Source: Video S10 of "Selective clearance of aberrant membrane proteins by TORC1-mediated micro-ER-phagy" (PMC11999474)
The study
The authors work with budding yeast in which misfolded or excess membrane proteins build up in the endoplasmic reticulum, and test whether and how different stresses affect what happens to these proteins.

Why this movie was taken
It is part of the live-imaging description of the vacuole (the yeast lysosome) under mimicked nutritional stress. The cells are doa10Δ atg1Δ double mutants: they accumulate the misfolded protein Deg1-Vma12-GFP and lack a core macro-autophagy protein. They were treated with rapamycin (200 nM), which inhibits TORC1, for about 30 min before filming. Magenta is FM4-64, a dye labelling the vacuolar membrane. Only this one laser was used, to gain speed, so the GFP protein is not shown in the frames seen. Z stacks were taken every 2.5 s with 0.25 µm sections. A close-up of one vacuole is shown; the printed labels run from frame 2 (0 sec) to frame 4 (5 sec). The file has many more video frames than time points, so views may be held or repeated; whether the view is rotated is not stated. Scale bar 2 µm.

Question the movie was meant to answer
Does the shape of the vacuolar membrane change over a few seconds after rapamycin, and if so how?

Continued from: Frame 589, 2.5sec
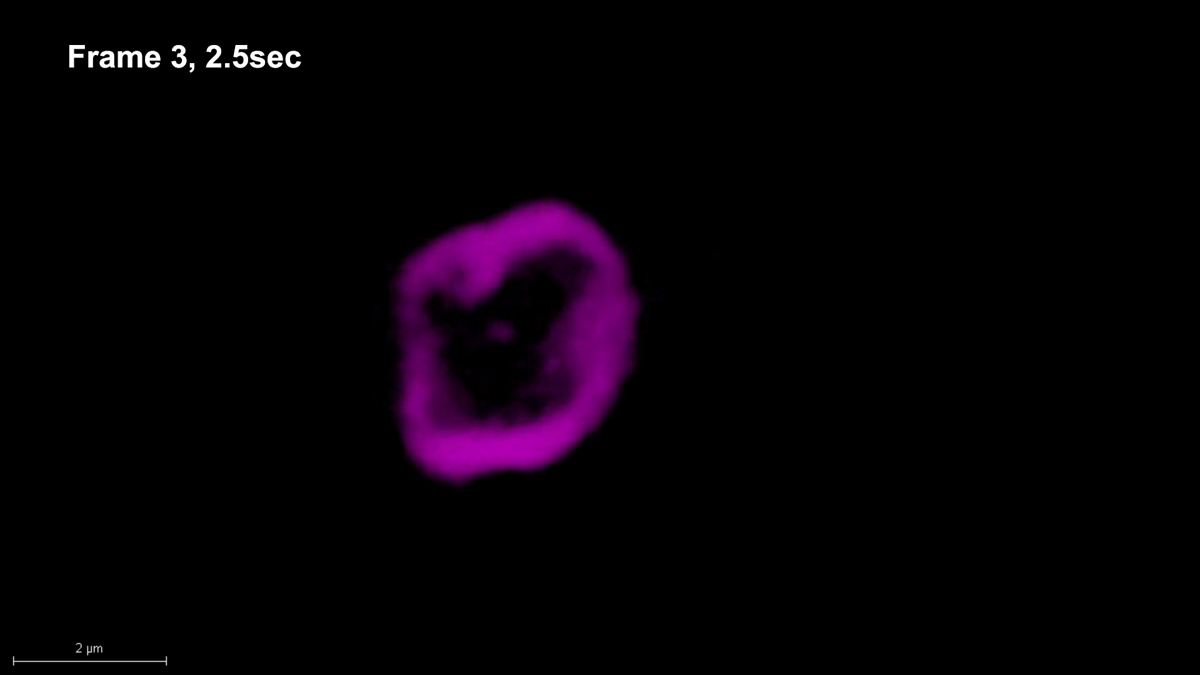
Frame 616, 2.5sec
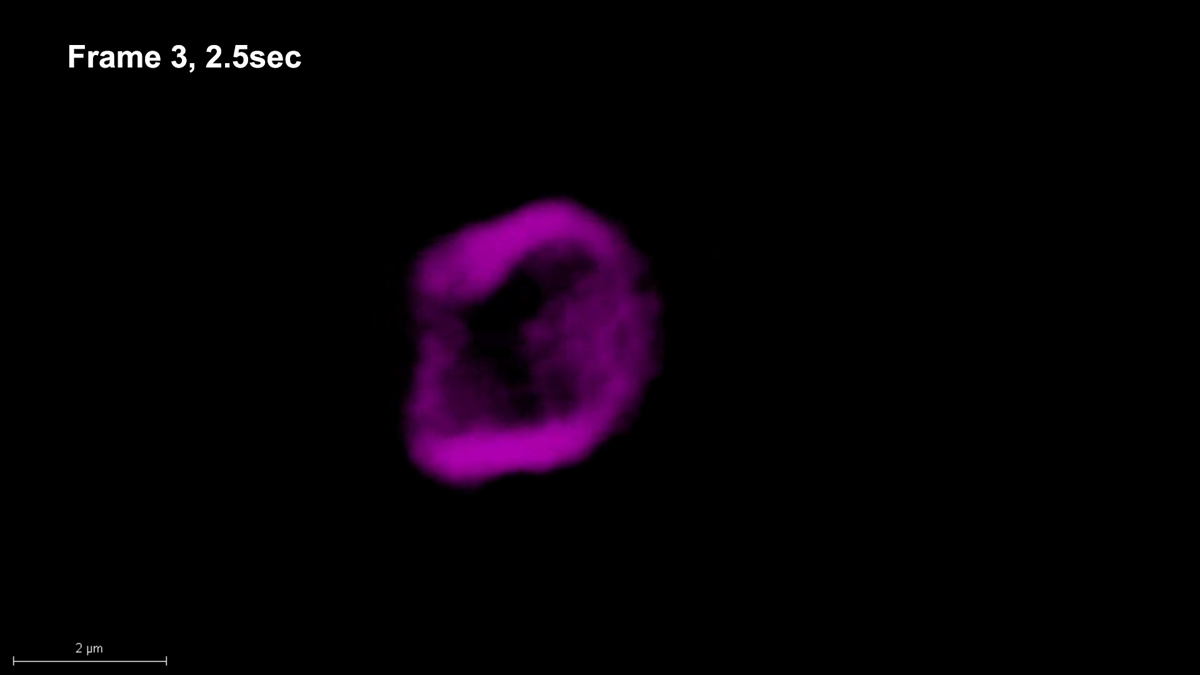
The vacuole has probably still not remodelled: the clock stays at 2.5 s, and the same turn simply goes further, with both side walls spreading into dim sheets while the top and base keep their strong FM4-64 signal.

The hook seen a moment ago blends into a broad, blunt shoulder as the recess beneath it fills in. The infolding is therefore probably an uneven ridge or pocket with membrane at several depths, and neither "bulb" nor "curled flap" describes it alone.

The luminal spot slides about 0.4 µm toward the stronger side wall, more than the fold does, which again places the two at different depths. It ends as a small bump on the edge of that wall's sheet. It may be the tip of a second, shallower infolding, but overlap with a free vesicle would look the same. It does not draw out into a clear streak.

The weak stretch below the fold now looks dim and notched inward, so I dismissed a dye-poor patch too readily, although missing depth remains possible.

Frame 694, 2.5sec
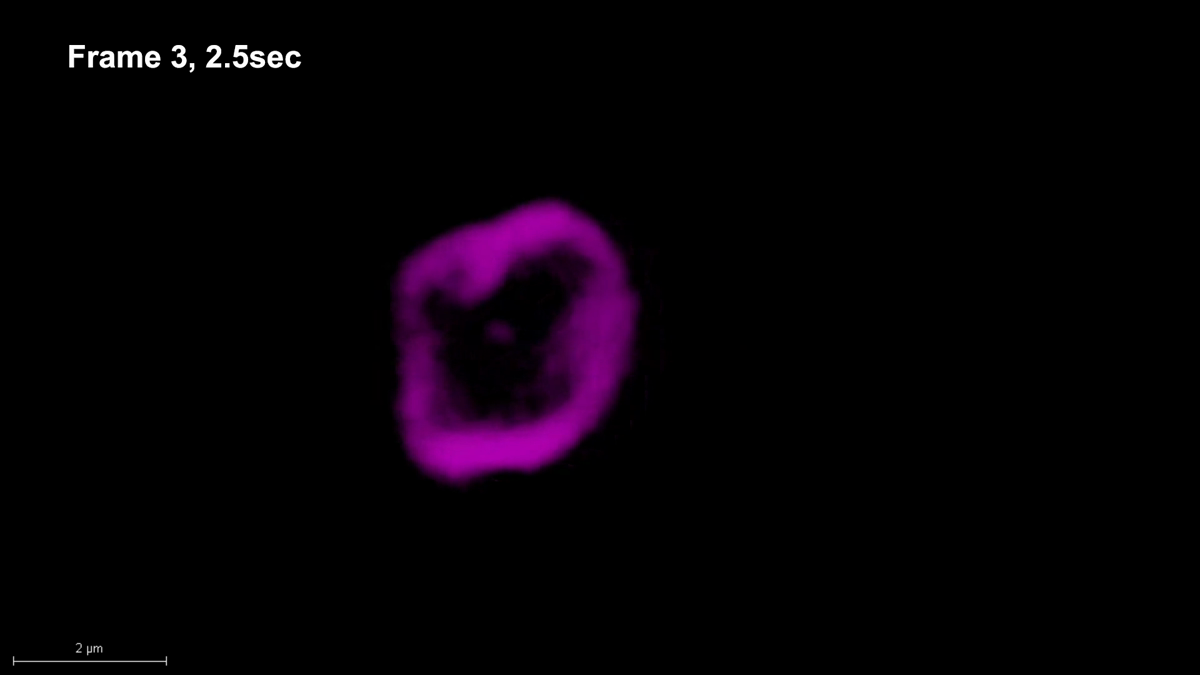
The vacuole has most likely not remodelled: the clock stays at 2.5 s, and the side walls spread slightly further before closing back into narrower FM4-64 bands through the same outlines, as expected if the turn peaks and reverses. The infolding regains its slanted hook and the recess beside it, so neither was lost or rebuilt.

The luminal spot is the informative part. It emerges from the edge of the stronger wall's sheet, separates, and ends compact, with dark lumen on all sides. An infolding from that wall should stay joined to it edge-on, so the second infolding I proposed there now looks less likely, and the bump was probably overlap. An internal vesicle fits well, but a thin tubule seen end-on, or a tip attached above or below the displayed depth, would also look isolated.

The wall below the fold is again continuous, though still dim, so its notch was at least partly an effect of angle.

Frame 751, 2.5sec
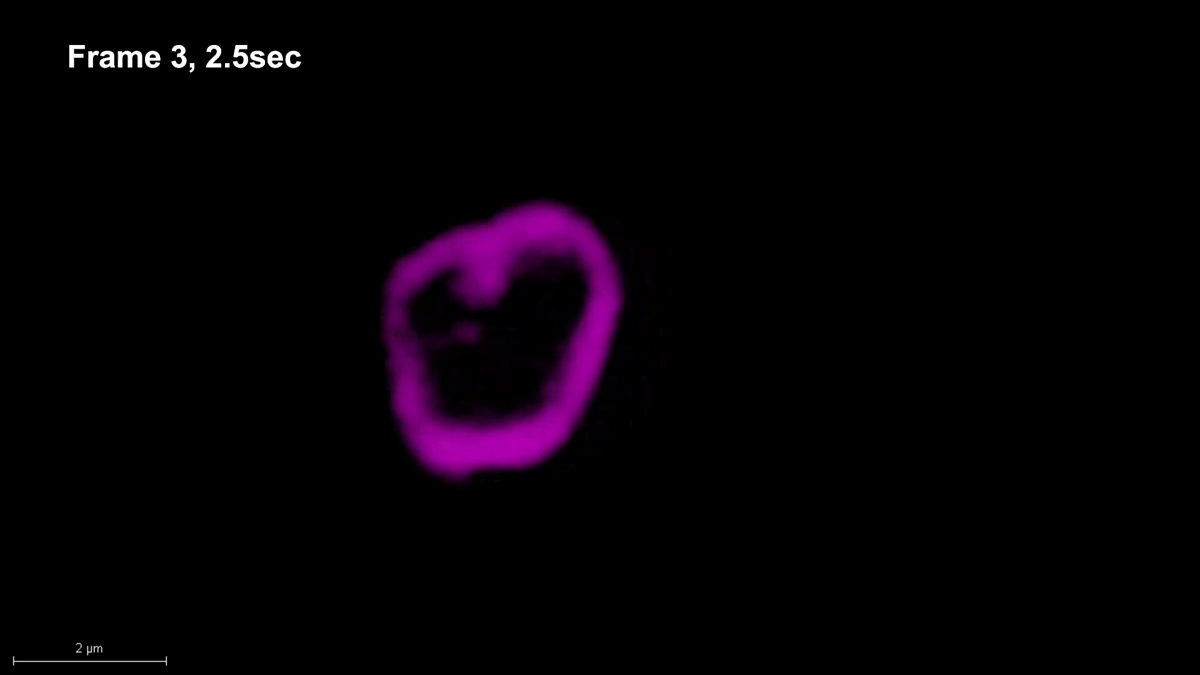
The vacuole has probably not remodelled: the clock stays at 2.5 s, and both side walls narrow from dim sheets into crisp FM4-64 lines, as expected when the view turns back edge-on. The infolding changes from a slanted hook into a blunt, rounded knob at almost the same depth, so this rounding within the time point is an effect of angle. It does not explain the wedge-to-knob change since 0 s, because the two edge-on views still differ.

The luminal spot moves about 0.4 µm toward the weaker side wall while the knob shifts 0.1 to 0.3 µm the other way, again placing them at different depths. As it does, the faint strand to that wall reappears, at over a third of the spot's own strength, and persists. My remark that an isolated internal vesicle fits well was therefore too strong, because a thin tubule or narrow fold from the weaker wall, with the spot as its thicker end, now looks at least as likely. Dim membrane overlapping a free vesicle could mimic this link, and no scission is seen.

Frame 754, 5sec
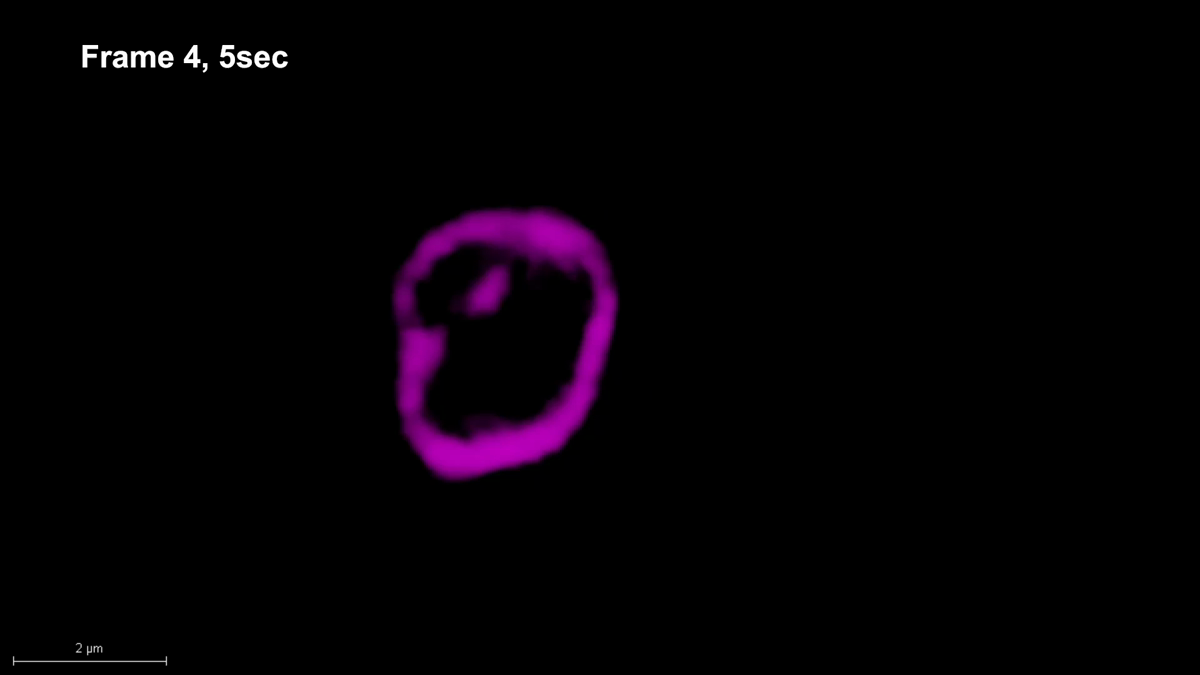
The vacuolar membrane has remodelled again within 2.5 s, more than before. The view is edge-on, yet no angle shown at 2.5 s resembles this one, so turning alone does not explain it. An FM4-64-positive body now lies apparently detached in the lumen. It is elongated, about 0.7 by 0.35 µm, sits where the knob's tip was and carries about as much signal as the knob's protruding part, several times that of the former spot. The wall above it has rounded out and the base has become slanted, while the outlined area falls by only about 4%. Scission of the infolding, as in microautophagy, would explain the knob's replacement by a body, but any such event fell between time points. A faint haze, about a fifth of the body's strength, still bridges to the wall, so a thin neck, or an attachment at another depth, could remain.

The weaker side wall now carries a strongly stained shoulder projecting about 0.5 µm inward, at the level where the faint strand met it, while the separate spot is gone. The spot and strand may have been drawn into this new fold. Strong staining here argues against a fixed dye-poor patch. Cargo remains unseen.

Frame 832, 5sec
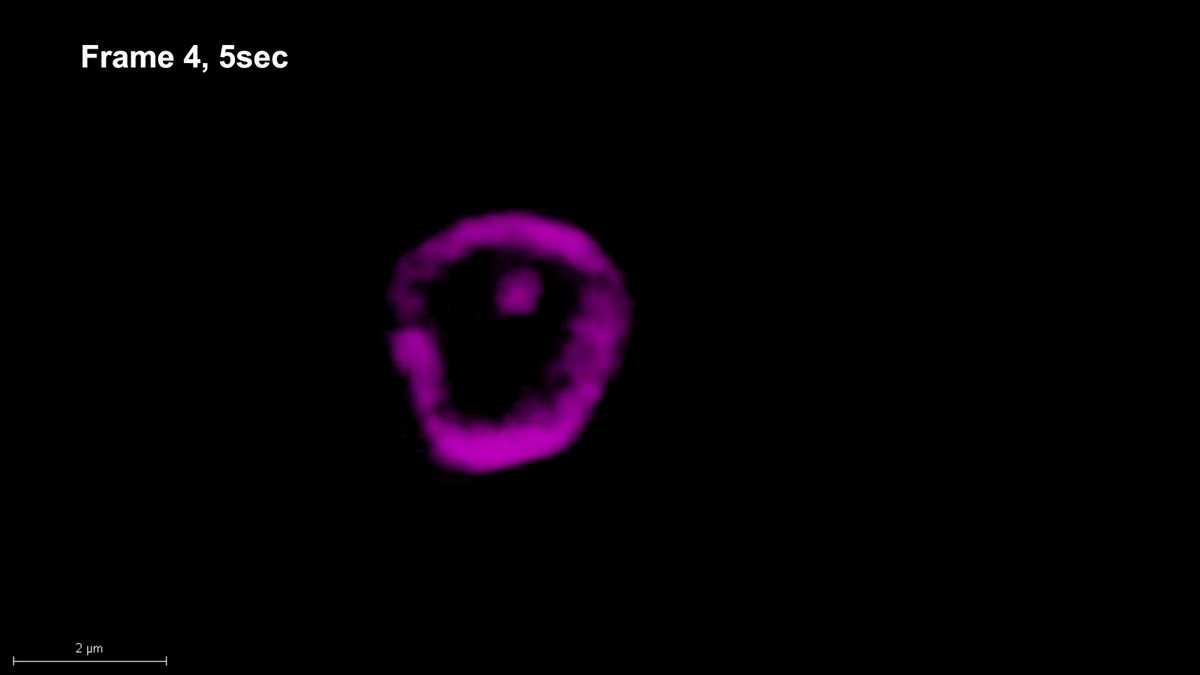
The vacuole has probably not remodelled again: the clock stays at 5 sec, and the side walls broaden into dim sheets while the top and base hold their height, as in earlier turns. The new angle ties the luminal body to the former infolding. It moves about 0.4 µm toward the stronger side wall, the same path the knob followed under this turn at 2.5 s and opposite to the spot's, so it occupies the knob's place in depth as well. It is ringed by dark lumen apart from a faint haze, and the haze toward the weaker wall fades. A vesicle cut from the infolding fits well, though a thin neck or an attachment at an undisplayed depth is not excluded.

The body changes from an elongated streak to a rounder patch about 0.6 µm across, so it is probably flattened or irregular. No enclosed cargo space is resolved.

The shoulder on the weaker wall slides outward over that wall, opposite to the body, so it lies on the other side in depth, where the spot and strand had been. It is hidden in profile here, not lost. The membrane just beyond its abrupt edge remains dim, so a dye-poor stretch there is again possible.

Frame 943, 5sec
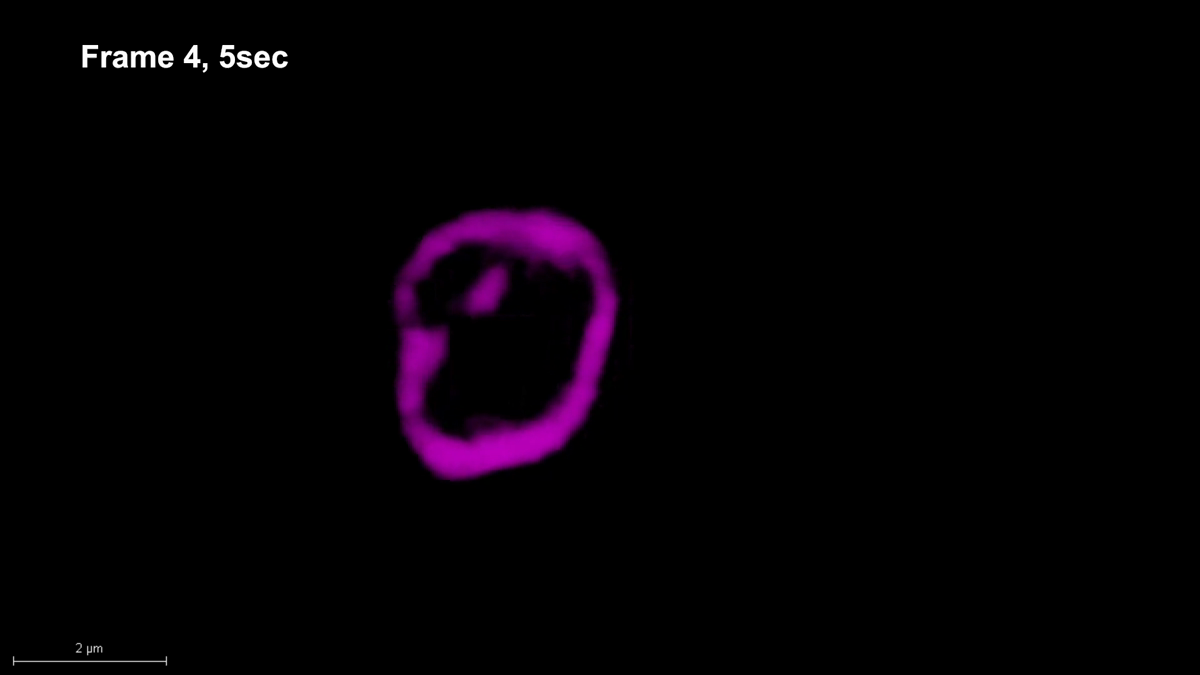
The vacuole has probably not remodelled: the clock stays at 5 sec, and its side walls broaden slightly further, then narrow through the same outlines into crisp FM4-64 lines, as expected when the view turns and returns. The luminal body drifts slightly farther toward the stronger wall, then goes from a roundish patch back to a slanted streak while moving about 0.5 µm toward the weaker side wall, so it is probably flattened or extended in depth, though axial blur adds to this. Dark lumen surrounds most of it throughout, which still favours a severed microautophagic vesicle. However, faint haze returns at its lower end and the gap to the wall above is narrow, so a thin neck remains possible.

The weaker wall's shoulder shifts opposite to the body, placing them at different depths, and again projects inward edge-on, as a local inward fold should. Its abrupt, level edge could reflect movement during scanning, but neither side wall's outline jumps at that level, so the whole vacuole did not shift. That leaves a dye-poor stretch beside the shoulder possible.

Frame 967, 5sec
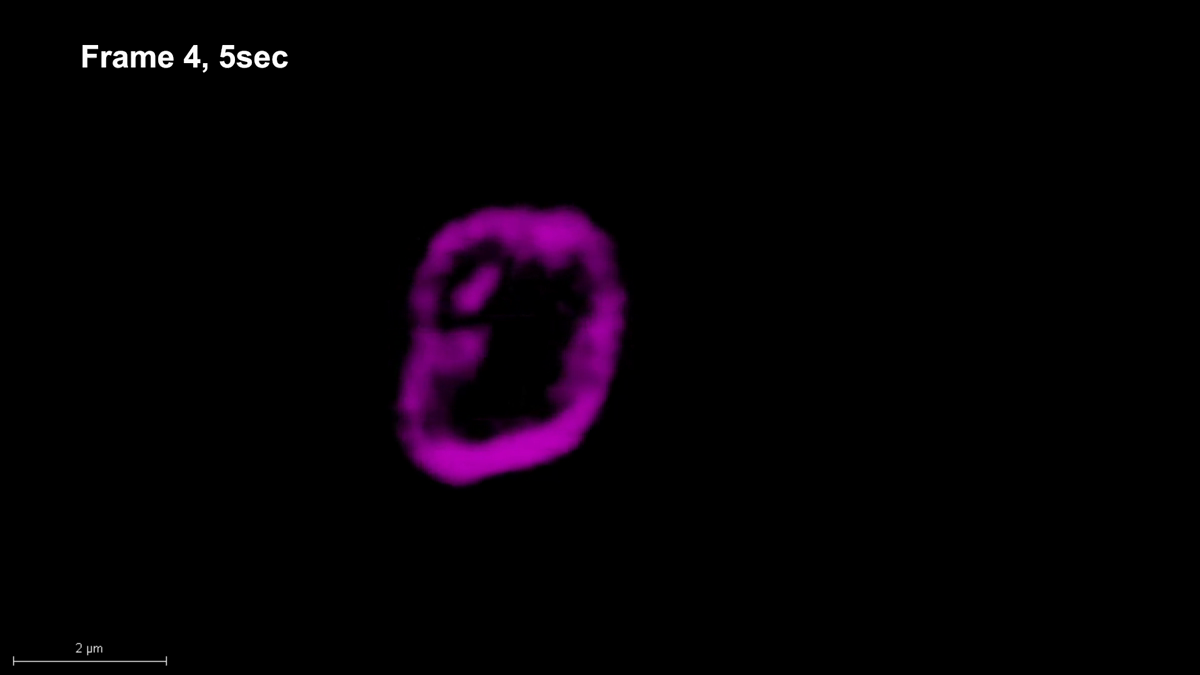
The vacuole has probably not remodelled: the clock stays at 5 sec, and both side walls broaden steadily into uneven sheets while the base holds its strong FM4-64 line, as in a turn past edge-on to the other side. From this side, the luminal body stays a slanted streak with dark lumen around most of it, and the haze at its lower end largely clears. It has now looked separate from both sides, which favours a severed microautophagic vesicle, although its upper end lies close to the wall and a thin neck there remains possible. The upper wall is still thickened beyond the body, so part of the infolding may remain in the wall; its outer surface stays smooth to within a few hundredths of a micrometre.

The weaker wall's shoulder lengthens into a dim tongue as its tip shifts about 0.5 µm into the lumen, opposite to the body's slight shift. It is probably a ridge extended in depth, not one growing now. Its upper edge stays straight and level as it lengthens, which a jump in a single optical section would not produce.

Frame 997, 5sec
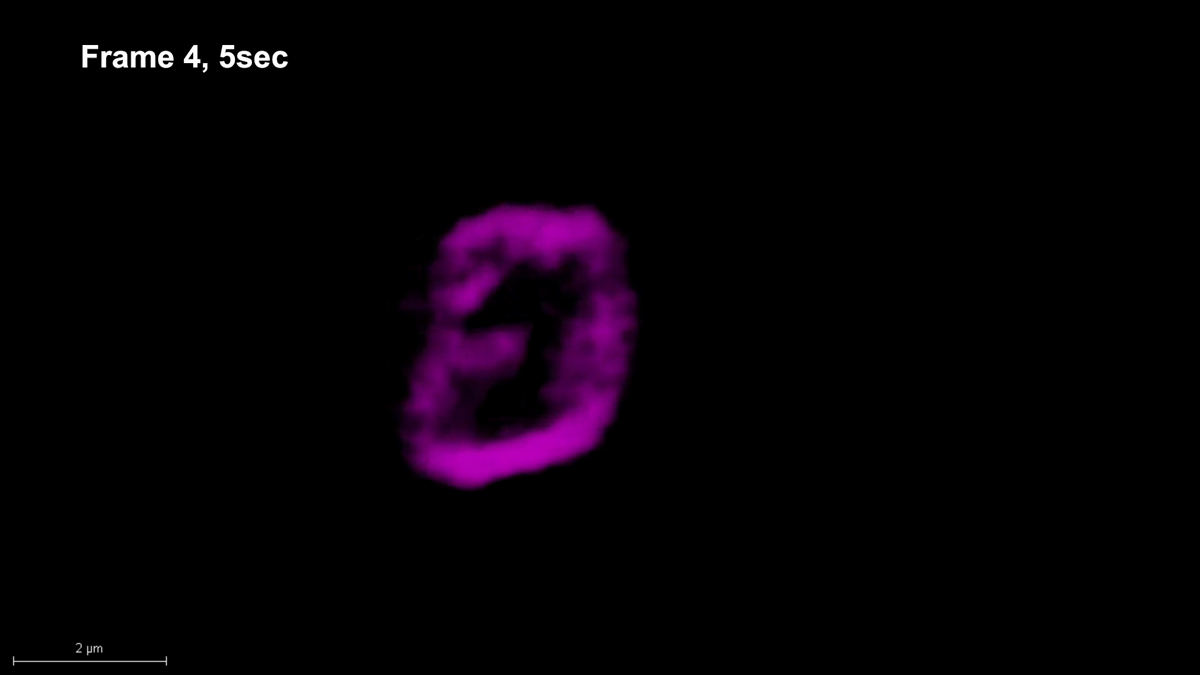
The vacuole has probably not remodelled: the clock stays at 5 sec, and the same turn goes further, with both side walls spreading into dim, patchy sheets while the base keeps its strong FM4-64 line.

The luminal body hardly moves while the weaker side wall's sheet spreads across to its lower end, closing the dark gap there; dim membrane also bridges part of its upper gap. Overlap along the line of sight explains this simply, so the body has not fused back. Still, I leaned too much on its looking separate from both sides, because at this angle an attachment at another depth cannot be excluded. A severed microautophagic vesicle remains plausible, but scission is unproven.

The shoulder's tongue reaches about 0.5 µm farther into the view, and its tip stays stronger than its stem. This supports a ridge or fold with membrane well away from the wall's edge-on plane. Its upper edge stays straight and level although the tongue now spreads over about 1.2 µm, so it probably spans several 0.25 µm sections; a scanning jump would have to recur at the same level in each, which makes movement during scanning less likely than I suggested.

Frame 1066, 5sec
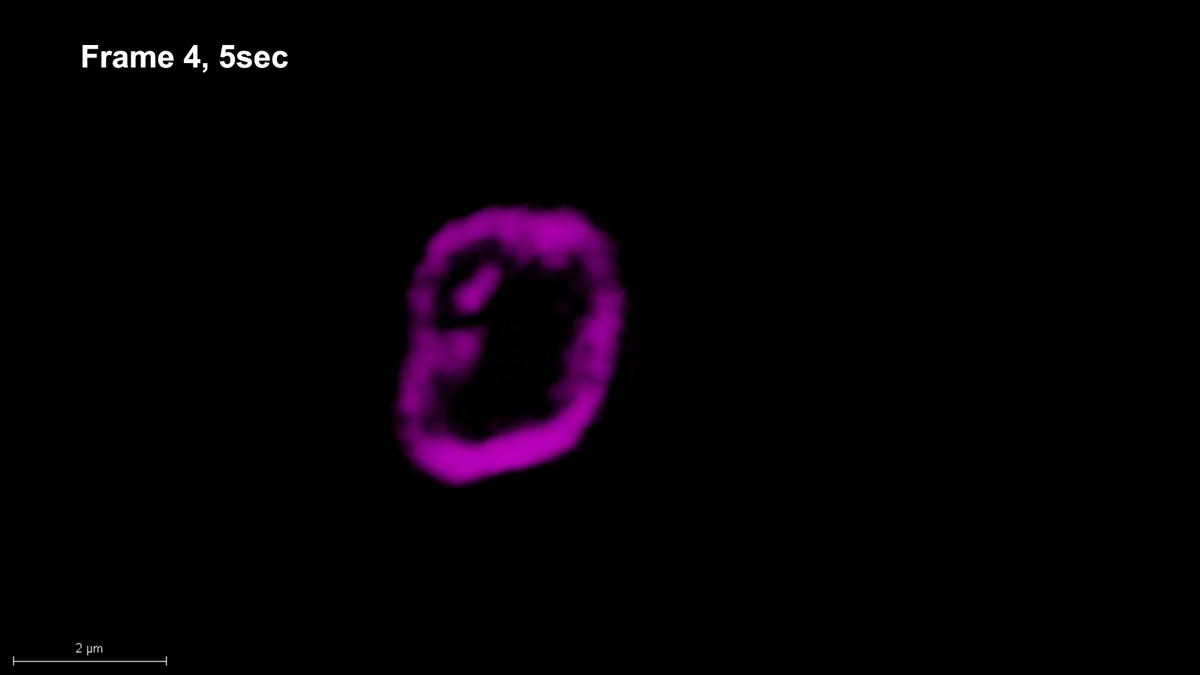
The vacuole has probably not remodelled: the clock stays at 5 sec, and after a brief hold near the steepest tilt both side walls draw back from dim sheets into narrower FM4-64 bands, while the base hardly changes, as expected when the turn reverses.

The luminal body keeps its slanted, rod-like form, and dark lumen reopens around its lower end and along the side facing the weaker wall. The closed gap was therefore mostly overlap with that wall's sheet, and the body had not fused back. This again fits a severed microautophagic vesicle, but its upper end still lies close to the vacuolar membrane, so a fine neck or an attachment at another depth remains possible.

The tongue's tip withdraws by about 0.6 µm to a short shoulder while the body hardly moves, which supports a ridge reaching to a different depth, not one retracting. The wall just beyond its level edge is dim but continuous, so any dye-poor stretch there is not a gap.

